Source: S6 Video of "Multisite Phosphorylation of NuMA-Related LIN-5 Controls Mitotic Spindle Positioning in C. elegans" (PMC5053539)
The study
The authors change individual phosphorylated residues of LIN-5, a protein that acts at the cell cortex with GPR-1/2 and dynein to pull on microtubules, and test what each change does to spindle behaviour and cell division in worm embryos.

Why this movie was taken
It is a representative spindle-severing experiment, used to assess cortical pulling forces. The one-cell embryo carries lin-5[S659E,S662D], in which two serines are replaced by acidic residues intended to mimic phosphorylation, and expresses GFP-β-tubulin (grey), which marks microtubules. The spindle midzone is cut with a UV laser at anaphase onset; the exact frame of the cut is not stated. Single-channel spinning disk confocal imaging at 25°C, one panel, anterior to the left. 78 frames, 0.5 s apart, about 39 s in all. No clock or scale bar is shown. The same assay was done on control embryos and other lin-5 mutants.

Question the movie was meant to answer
How do the anterior and posterior spindle poles move after the spindle is cut in this mutant, and how fast?

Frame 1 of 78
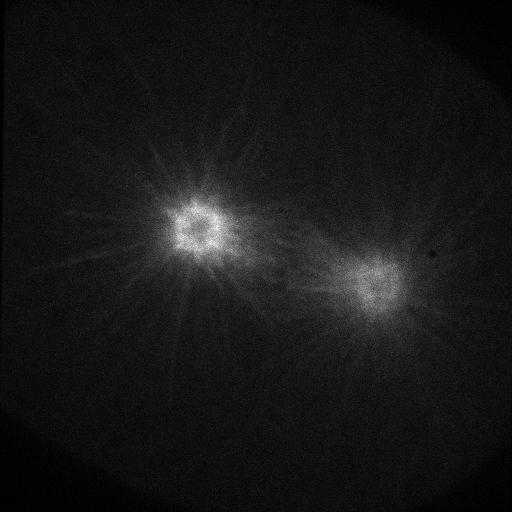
The one-cell worm embryo is holding its mitotic spindle under tension, with GFP-β-tubulin marking microtubules that converge on two centrosomes, anterior (left) and posterior (right). Each centrosome also sends astral microtubules outward. From other work, Gα, GPR-1/2 and LIN-5 anchor dynein at the cortex, where dynein holds the shrinking ends of these microtubules and pulls the poles apart. The spindle between the poles resists. In wild type the posterior cortex pulls harder, which displaces the spindle and makes the division unequal. Cutting the midzone removes that mechanical link, so each pole's speed afterwards reports the net pull on it (the read-out used in PMC6214656), less cytoplasmic drag. Here the test is whether acidic residues at S659 and S662 of LIN-5 change that pull.

The poles are already well separated. The spindle is tilted, but the visible part of the cell outline is tilted the same way, so the spindle probably lies close to the long axis; the ends of the cell are cropped, so the exact angle is uncertain. The anterior centrosome forms a tubulin-rich ring around a dimmer core, probably a large centrosome nucleating microtubules from its periphery; the posterior one looks hazier, probably because it sits slightly out of focus. Long astral fibres extend from both toward the cortex. Faint microtubules still enter the region between the poles, where unlabelled chromosomes would lie, but one frame cannot show whether the midzone is intact or already cut.

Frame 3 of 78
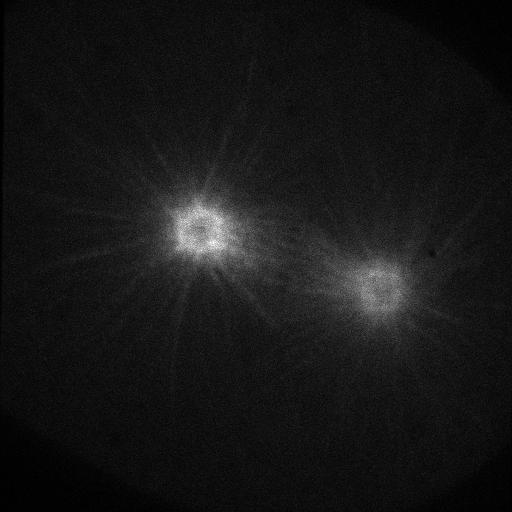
The spindle still behaves as one linked body, so the midzone has probably not been cut yet, or the cut has not yet freed the poles. Over this one second both centrosomes shift slightly toward the posterior while the distance between them changes by only about 1%. The posterior pole also moves a little sideways, turning the spindle by less than 1°. A small joint shift like this would fit a slight excess of pull toward the posterior, with the spindle transmitting it to both poles, but it is too small and brief to measure the pull on either one.

The posterior centrosome now shows a ring with a dimmer core, like its partner, supporting the earlier guess that its haze came from focus. Individual astral fibres become clearer or fade within half a second, probably through growth and shrinkage as well as movement through the thin focal plane. Microtubules still extend from both poles into the midzone, and no distinct gap has opened there.

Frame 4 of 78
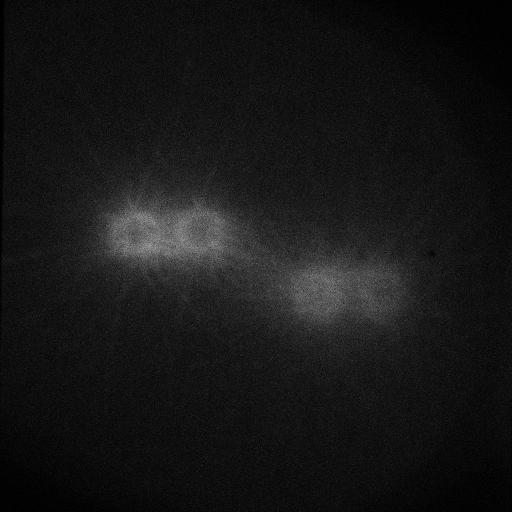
The spindle probably remains one linked body here, because the anterior and posterior centrosomes keep the same separation and tilt as half a second ago. Each centrosome appears twice, but both pairs are offset by the same distance in the same direction, so this is almost certainly one exposure recording the embryo at two positions as it moved relative to the camera, perhaps during aiming of the UV laser. Centrosomes do split into daughter centrioles later in the worm's division, but two poles would not split by the same large step within 0.5 s. Sharing the light between two positions also explains the dimmer asters, so this is not evidence of microtubule loss.

The displacement therefore says nothing about cortical pull in the mutant. The small joint posterior shift noted earlier could also have been partly image movement. The cut may be happening around now, but no pole recoil yet shows it.

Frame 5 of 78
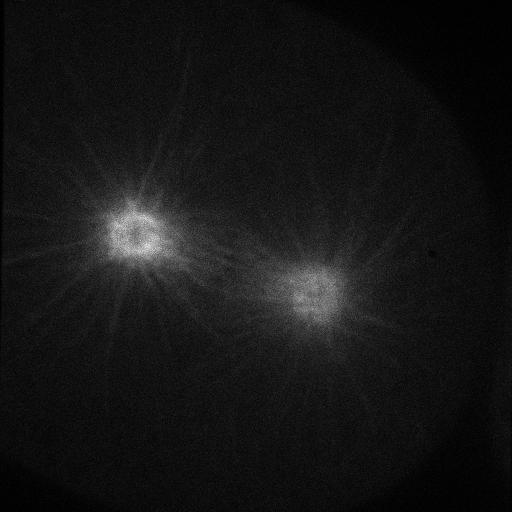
The spindle is still acting as one linked body. Only one anterior and one posterior centrosome are present again, at nearly the same separation and tilt as each offset pair half a second ago. This supports reading the doubling as a single exposure that caught two image positions, not as centrosome splitting.

Both asters survived intact. Astral fibres again run from each centrosome far into the cytoplasm, some of the anterior ones toward the anterior cortex. Microtubules could not have regrown over such lengths in half a second, so the earlier dimming was optical. These fibres are the ones through which cortical dynein can pull.

Between the poles, faint microtubules still extend inward from both sides. The middle is dim, but no clear-cut gap separates the two halves, and dimness there could also reflect chromosomes excluding tubulin. If the laser has already fired, the poles have not yet visibly recoiled, so the mutant's pulling forces cannot be judged yet.

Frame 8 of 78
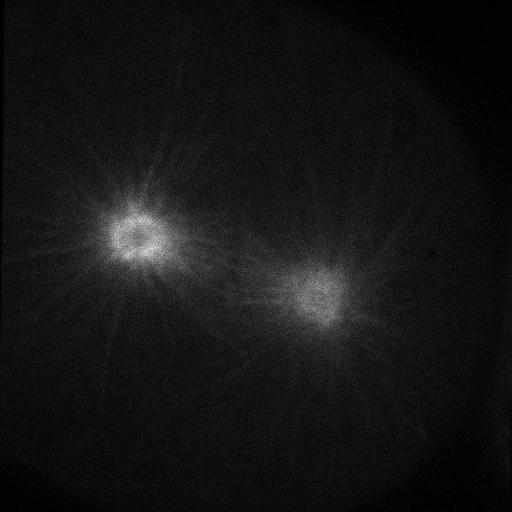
The spindle is drifting sideways and slightly toward the posterior as one linked body, with no sign of release. Over these 1.5 s both centrosomes move in nearly the same direction inside a cell outline that stays still, so the drift is a real movement of the spindle. The posterior pole goes a little further than the anterior one. Their separation grows by only about 1%, which is at the limit of what can be measured, partly because the posterior ring has blurred, probably by moving out of focus.

The uneven step would fit slightly stronger pull on the posterior aster, passed through the spindle to its partner, but it is too small to show that. A freed anterior pole should retreat toward its own cortex, and here it moves the other way. Fibres from the posterior centrosome still run inward as a loose bundle, and the dim middle has not become a clear gap. There is no recoil yet from which to compare forces.

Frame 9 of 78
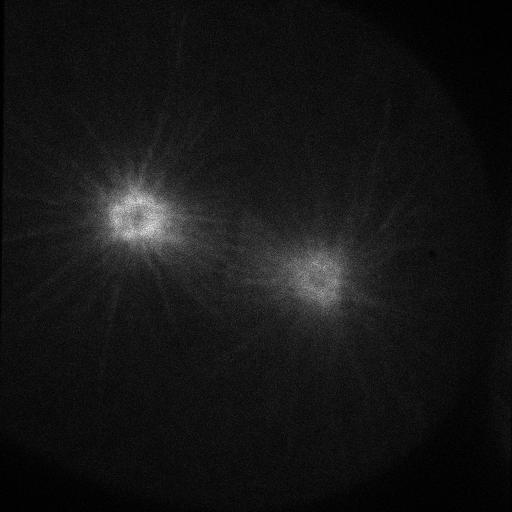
The spindle is still held as one body, and the poles have not recoiled. Both centrosomes move sideways together by nearly the same amount in half a second, and their separation and tilt barely change. The astral fibres and the faint embryo outline shift with them, so the whole embryo has most likely moved relative to the camera, as in the earlier double exposure. Cortical pulling would instead move the asters within the cell, and anaphase rocking in wild type typically swings the two poles in opposite directions.

The separation has not grown since the last note, so nothing suggests that release has begun. Microtubules still reach inward from both centrosomes, and the dim middle shows no definite cut. If the repositioning belongs to laser targeting, the cut could be close, but that is a guess. The force acting on each pole in this mutant still cannot be read.

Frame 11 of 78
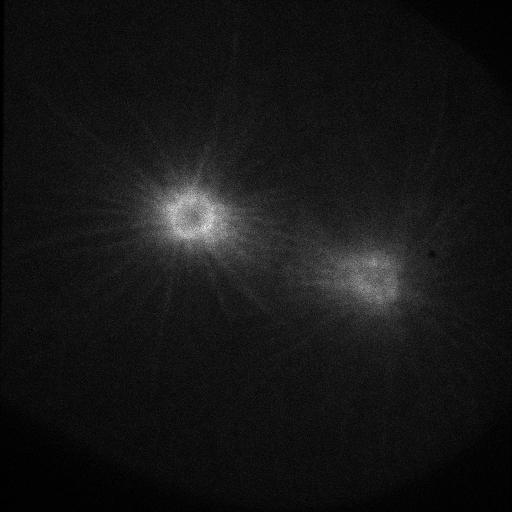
The spindle remains mechanically linked and neither pole has recoiled. Both centrosomes move toward the posterior by the same large step, all of it in the last half second, while their separation and tilt stay almost unchanged. The embryo's outline and the long astral fibres move with them, so the whole embryo was displaced relative to the camera, probably while the midzone was being positioned for the laser. Cortical dynein would have moved the asters inside a stationary cell outline. This step therefore says nothing about pulling force in the mutant.

The anterior centrosome keeps its ring and a full set of astral fibres, so its connections for pulling appear intact. The posterior centrosome looks angular, with a rather straight face toward the posterior cortex. In wild type, cortical pulling flattens this centrosome later in anaphase, so early deformation is possible, but its blurred focus could give the same look. Microtubules still reach into the midzone from both sides, with no definite cut between them.

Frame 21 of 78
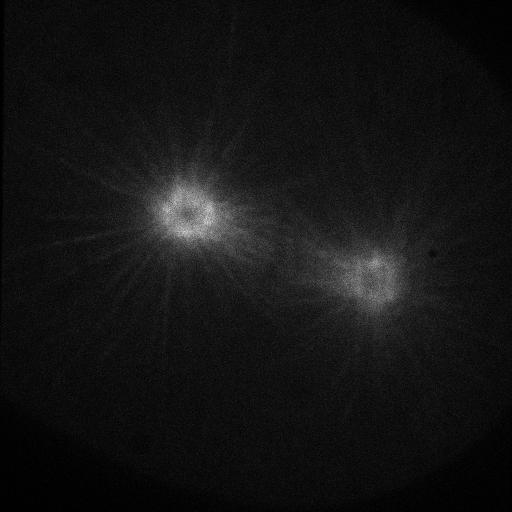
The linked spindle hardly changes length, without the abrupt recoil expected when a severed midzone releases the poles. Over these 5 s both centrosomes drift slightly toward the anterior, and the distance between them grows by only 1–2%. The cell outline stays still, so the drift is a real movement of the whole spindle. The anterior pole moves marginally further than its partner. Such a small gain could be the start of anaphase elongation, with a still-connected midzone yielding slowly to outward pull, but it is close to the measurement limit.

Both centrosomes blur partway through and then sharpen within about a second, so the brief loss of ring structure was a focus change rather than disassembly. The posterior centrosome now shows a clearer ring, which weakens the earlier suggestion that cortical pulling was flattening it. Microtubules still reach inward from both poles with no definite gap, so these slow movements do not yet measure the mutant's cortical pulling forces.

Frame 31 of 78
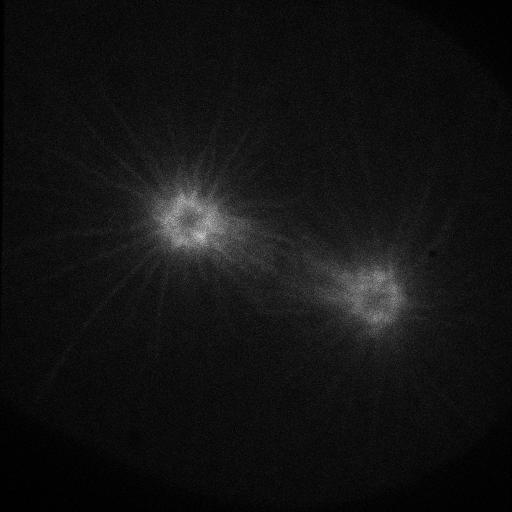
The spindle is tilting while it stays linked, with the posterior pole doing most of the moving. Over these 5 s the posterior centrosome drifts steadily sideways, a little over twice as far as its partner, which shifts in the same direction. The spindle turns by 2–3° and lengthens by about 2%. The cell outline does not move, so the posterior aster is probably being pulled harder toward one side of the cortex. In wild type, uneven pulling by cortical dynein rocks the posterior pole more strongly, and this rocking begins at about anaphase onset (PMC2924899). This could be the start of such a swing, but with no reversal yet it is not an oscillation.

Microtubules from both centrosomes now converge more visibly across the region between them, some along its edge. Small dim patches among them may be chromosomes excluding tubulin. With no gap and no rapid separation, the midzone still appears at least partly intact, so axial pull in this mutant remains unmeasured.

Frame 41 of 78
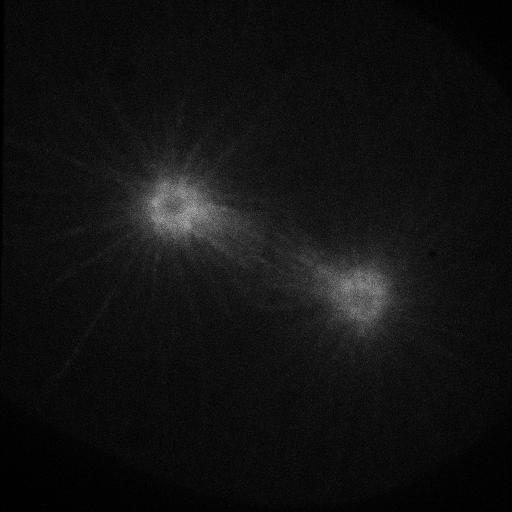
The spindle is still being lengthened as one linked body, but the anterior pole has now become the more mobile one. Over these 5 s the anterior centrosome drifts toward its own cortex and sideways, moving faster in the second half. The posterior centrosome goes on swinging toward the opposite side for about 3 s, then turns back and follows its partner toward the anterior. The poles separate by 3–4%, and the spindle tilts another 3°.

The cell outline is stationary, so this is a real shift of net pull toward the anterior cortex, probably transmitted through the spindle to the posterior pole. For those first 3 s the two poles move sideways in opposite directions, as they do in wild-type rocking, and the posterior one then reverses; one swing does not yet establish a repeating oscillation.

Straighter microtubule bundles now run between the poles around small dim patches, probably chromosomes. A posterior pole that follows its partner instead of recoiling suggests the midzone still carries load, so the mutant's cortical pull on each pole remains unmeasured.

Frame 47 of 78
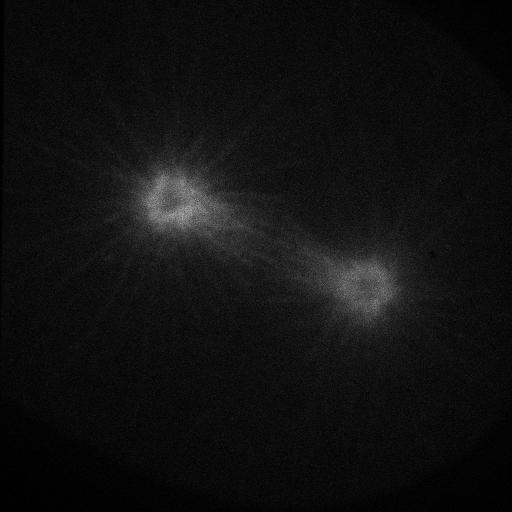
The linked spindle is swinging back across the cell while it stretches only a little. Over these 3 s the posterior centrosome moves back toward the side it came from, further than the anterior one, which moves the same way. The spindle's tilt relaxes by about 1°. The cell outline does not move, so this is a real movement. It extends the reversal that began in the last interval, as expected if the stronger pull on the posterior aster switches from one side of the cortex to the other, but one swing and partial return is not a full oscillation.

The poles separate by a further 1–3%. The anterior centrosome creeps toward its own cortex, while the posterior one stops following it and turns toward the posterior in the last second. Outward pull on the posterior aster may again exceed what the spindle transmits, or the midzone may be yielding more easily.

Microtubule bundles still cross the midzone without a clear gap. Two specks, present in one exposure, lie off the spindle and do not mark a cut. This is still elongation, not clear recoil.

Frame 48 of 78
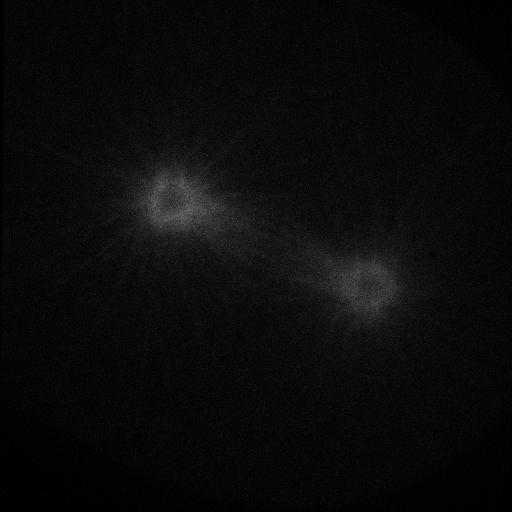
The spindle has not visibly recoiled, but this may be the moment when the midzone is being cut. GFP-β-tubulin signal falls by about 40% everywhere in half a second: both centrosomes, both asters and the cytoplasm dim together. Microtubule depolymerisation would leave the freed GFP-tubulin in the cytoplasm, and a midzone cut would not dim both asters equally, so the embryo was most likely exposed to less imaging light in this frame, possibly because the light path was switched for the UV laser.

Both centrosomes keep their rings, and the tilt is essentially unchanged. The anterior pole stays almost in place while the posterior one edges toward the posterior, lengthening the spindle by about 1%, which is near the measurement limit. Bundles across the midzone are harder to follow, but the dimming alone could explain that, so severing is not established. The poles' next movements will show whether the link has broken.

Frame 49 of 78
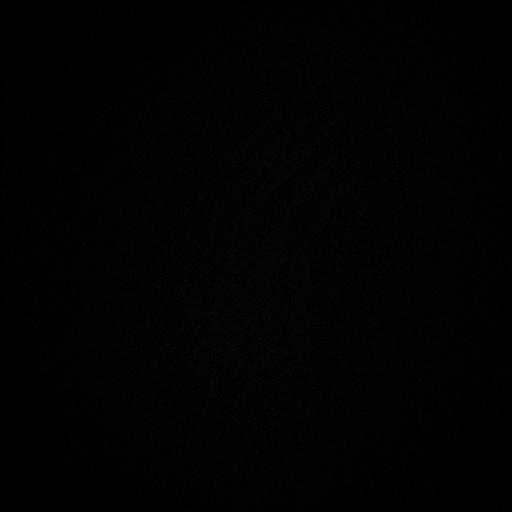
The spindle cannot be seen in this exposure, and the midzone is probably being cut now. Normal GFP-β-tubulin signal is gone: no centrosomes, asters or midzone fibres are visible. The cell cannot have lost its microtubules this way: disassembly of two whole asters and their centrosomes within half a second is implausible, and the released GFP-tubulin would still make the cytoplasm glow. The imaging light was therefore almost certainly blocked, which strengthens the earlier guess that the previous dimmed exposure caught the light path switching for the UV laser.

The very weak haze that remains is not spread evenly. It forms a broad stripe running across the cell and through the point where the middle of the spindle lay half a second earlier. That is where a midzone cut would be aimed, so the stripe is probably fluorescence excited by the UV light itself.

Neither pole can be located, so nothing is known about their movement here. If the link is broken now, cortical dynein could already be pulling the two asters apart unseen, so any recoil measured when the signal returns may miss its earliest moments.

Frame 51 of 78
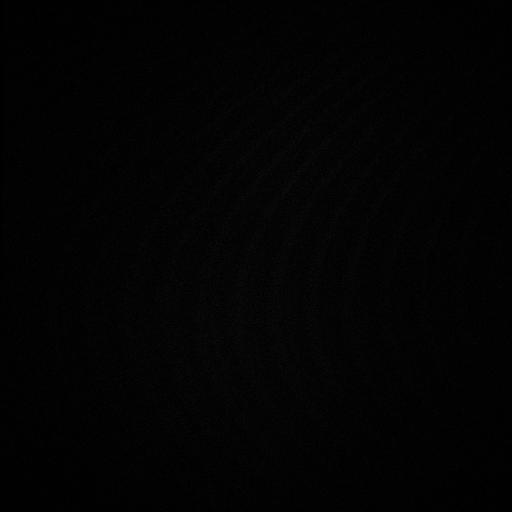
The spindle remains unseen for another second, so any recoil of the two poles is passing unrecorded. The midzone is probably still under the UV laser. The weak stripe of light across the cell stays in the same place, through the last known middle of the spindle, and grows slightly brighter. GFP-β-tubulin otherwise gives almost no signal, and neither the centrosomes nor the asters can be located.

The evenly spaced curved bands within this stripe, clearest in the latest exposure, are not microtubules. They do not converge on any centrosome and they take no account of the spindle. They are most likely arcs traced by the spinning disk's pinholes under brief or pulsed illumination, which would fit UV pulses.

Astral microtubules and the cortical dynein that pulls on them should be working throughout the gap, whatever the camera records. If the link is already broken, the last readable pole positions, now about 1.5 s old, can give only an average speed across the gap, not the initial speed of either pole in this mutant.

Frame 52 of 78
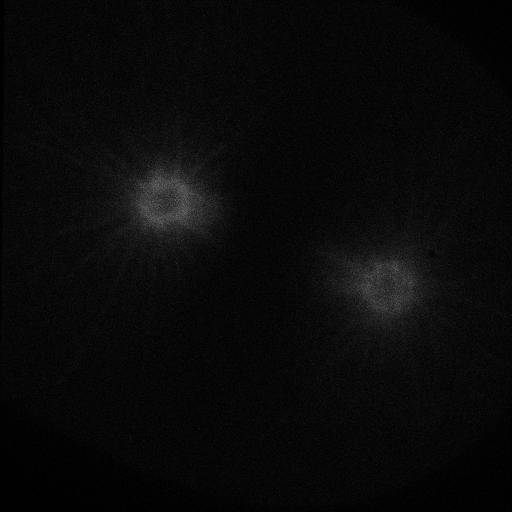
The spindle has probably been cut, and the poles have already begun to recoil unseen. The separation between the centrosomes is about 11% larger than in the last readable exposure 2 s ago, and the cell outline has not moved. Most of this comes from the posterior centrosome, which has travelled about three times as far as the anterior one. The linked spindle needed more than 10 s for a similar gain. This is only an average across the gap, so the true early speeds may have been higher.

Both asters survive. GFP-β-tubulin signal has returned, still dim, each centrosome keeps its ring, and a short fan of microtubules points toward its partner, probably the stub of its half-spindle. The bundles that crossed the midzone are no longer visible. Their absence is not proof of cutting, because a broad dark band now crosses the whole cell between the asters, including cytoplasm far to either side of the spindle. The UV light has evidently bleached GFP-tubulin along that band, so microtubules inside it could be present but dark. The jump in pole separation is the better evidence for severing. Long astral fibres from the anterior centrosome still reach toward the cortex, giving cortical dynein something to pull on.

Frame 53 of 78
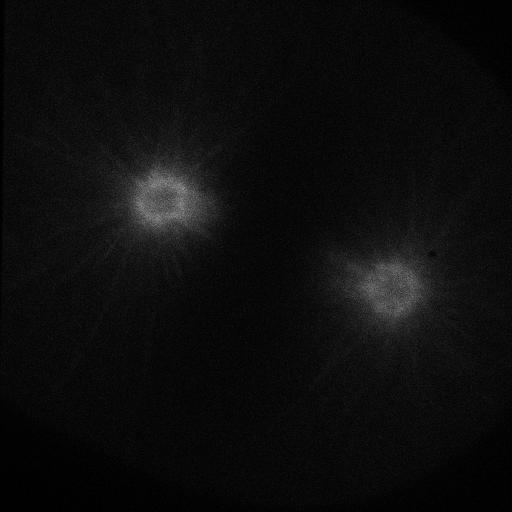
The two half-spindles are coming apart, the first step seen directly, so the midzone no longer holds them and cortical pull is moving each aster separately. In half a second the anterior centrosome moves toward its own cortex and the posterior one toward the opposite cortex, widening their separation by about 3–4%. Before the blackout, a gain of that size took 3 s or more. Because the poles move in opposite directions, image drift cannot explain it.

GFP-β-tubulin signal is recovering as imaging light returns, and astral fibres can be followed from both centrosomes. Outside the dark band the cytoplasm is back to nearly nine-tenths of its earlier brightness, while inside it remains at about half, so the band is bleached rather than underlit. The missing midzone bundles therefore cannot be judged from brightness, but continuing separation supports true severing.

The posterior step is about one and a half times the anterior one, in line with the larger posterior displacement during the gap, although a single half-second step is too short to rank the forces in this mutant.

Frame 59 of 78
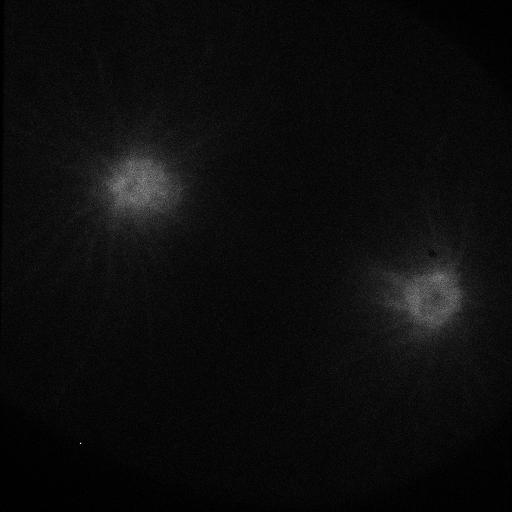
The midzone has been severed, and cortical pull now carries each aster toward its own end of the cell. Over these 3 s the centrosomes separate by about 29%, against only 1–3% in a similar time before the blackout. A bleached but intact midzone would not allow this sustained release.

The posterior centrosome travels about 1.3 times as far as the anterior one, and both keep a fairly steady pace. If drag on the asters is similar, net pull is stronger at the posterior, so this mutant embryo keeps the direction of asymmetry known from wild type. Whether the forces are raised or lowered needs a scale and the controls.

The bleached band across the cell is softening as unbleached tubulin mixes in from either side, yet no bundles appear between the half-spindle stubs. The posterior centrosome looks more angular, possibly deformed by pulling. The anterior ring has filled in and blurred, probably by leaving focus, though deformation could contribute.

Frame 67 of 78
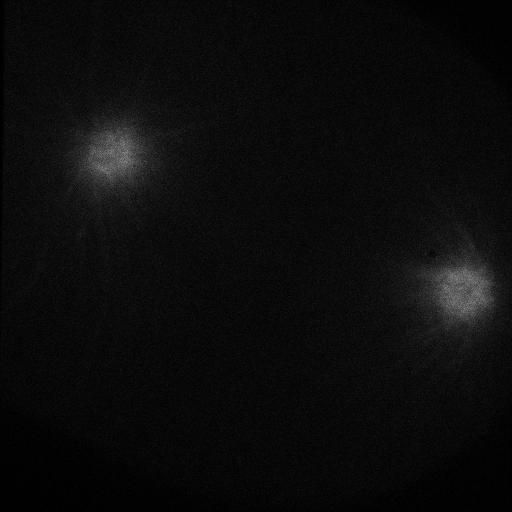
Cortical pull still draws the two severed asters apart, but more slowly and with a changed balance. Over these 4 s the centrosomes separate by about 18%, at roughly 60% of their earlier speed. The posterior centrosome slows markedly, and in the last 1.5 s it covers only about half the distance of the anterior one, which keeps a fairly steady pace. Over the whole interval the two travel similar distances, the anterior one about 1.1 times as far.

Both asters also veer toward the same side of the cell, by similar amounts, so the line joining them keeps its direction. The cell outline stays still, so this is real movement, probably from stronger pull or less resistance on that side.

The posterior aster started faster, so it has probably neared its end of the cell, where shorter astral fibres, cortical resistance or lateral pulls would oppose further advance. Its late slowing therefore need not mean weak dynein force. The posterior excess seen in this mutant belongs to the early recoil, the better measure of pull.

The posterior ring is clear midway, then fills in, probably through focus. Its half-spindle stub fades, by disassembly or focus, and no bundles reconnect the halves.

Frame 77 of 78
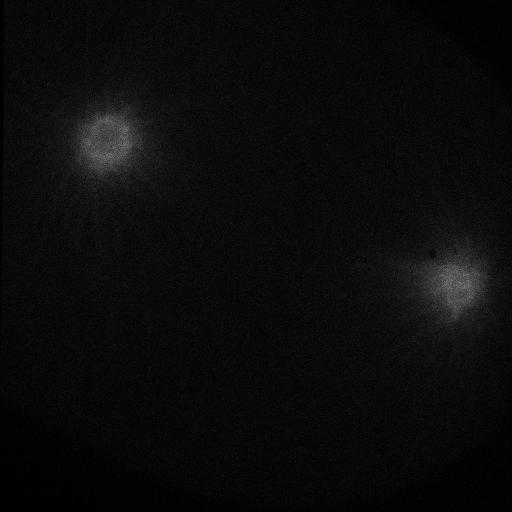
The recoil has run out, and each aster now sits near its end of the cell with the forces on it roughly balanced. Over these 5 s the centrosomes' separation changes by no more than about 1%, against about 18% in the previous 4 s. The anterior centrosome still creeps sideways, while the posterior one stops advancing, eases slightly back from the posterior cortex and drifts a little to the same side before partly returning. The cell outline stays still, so these small movements belong to the asters. Cortical dynein is probably still pulling, but from several sides at once and against resistance close to the cortex, so this plateau does not measure force in the mutant.

The anterior ring with its dimmer core is clear again by the end, supporting focus rather than deformation for its earlier filling-in. The posterior centrosome looks irregular, with a small sideways point, possibly pericentriolar material being stretched by pulling. Both asters fade somewhat, through bleaching, focus or microtubule loss, and no bundles reconnect them. The informative comparison remains the faster posterior movement just after the cut.

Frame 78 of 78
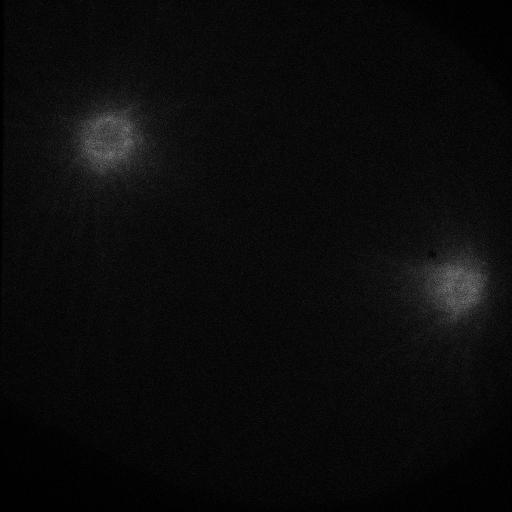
The two severed asters stay parked near their ends of the cell, with the forces on each still roughly balanced. In this last half second, the separation between the centrosomes is essentially unchanged. The anterior centrosome continues its slight sideways creep, and the posterior one shifts a little the opposite way, a step close to the measurement limit.

The posterior centrosome looks rounder, with a hint of a dimmer core, and its sideways point is blunter. That weakens the last note's suggestion of pericentriolar material being stretched by pulling, although brief pulling or a focus change could also alter the outline. No microtubule bundles reconnect the half-spindles.

For this lin-5[S659E,S662D] embryo, the movie therefore shows strong recoil of both poles, faster at the posterior early on, then a plateau. LIN-5 carrying these acidic residues evidently still permits substantial, asymmetric pulling. Whether it raises or lowers force needs calibrated speeds from many embryos and controls.

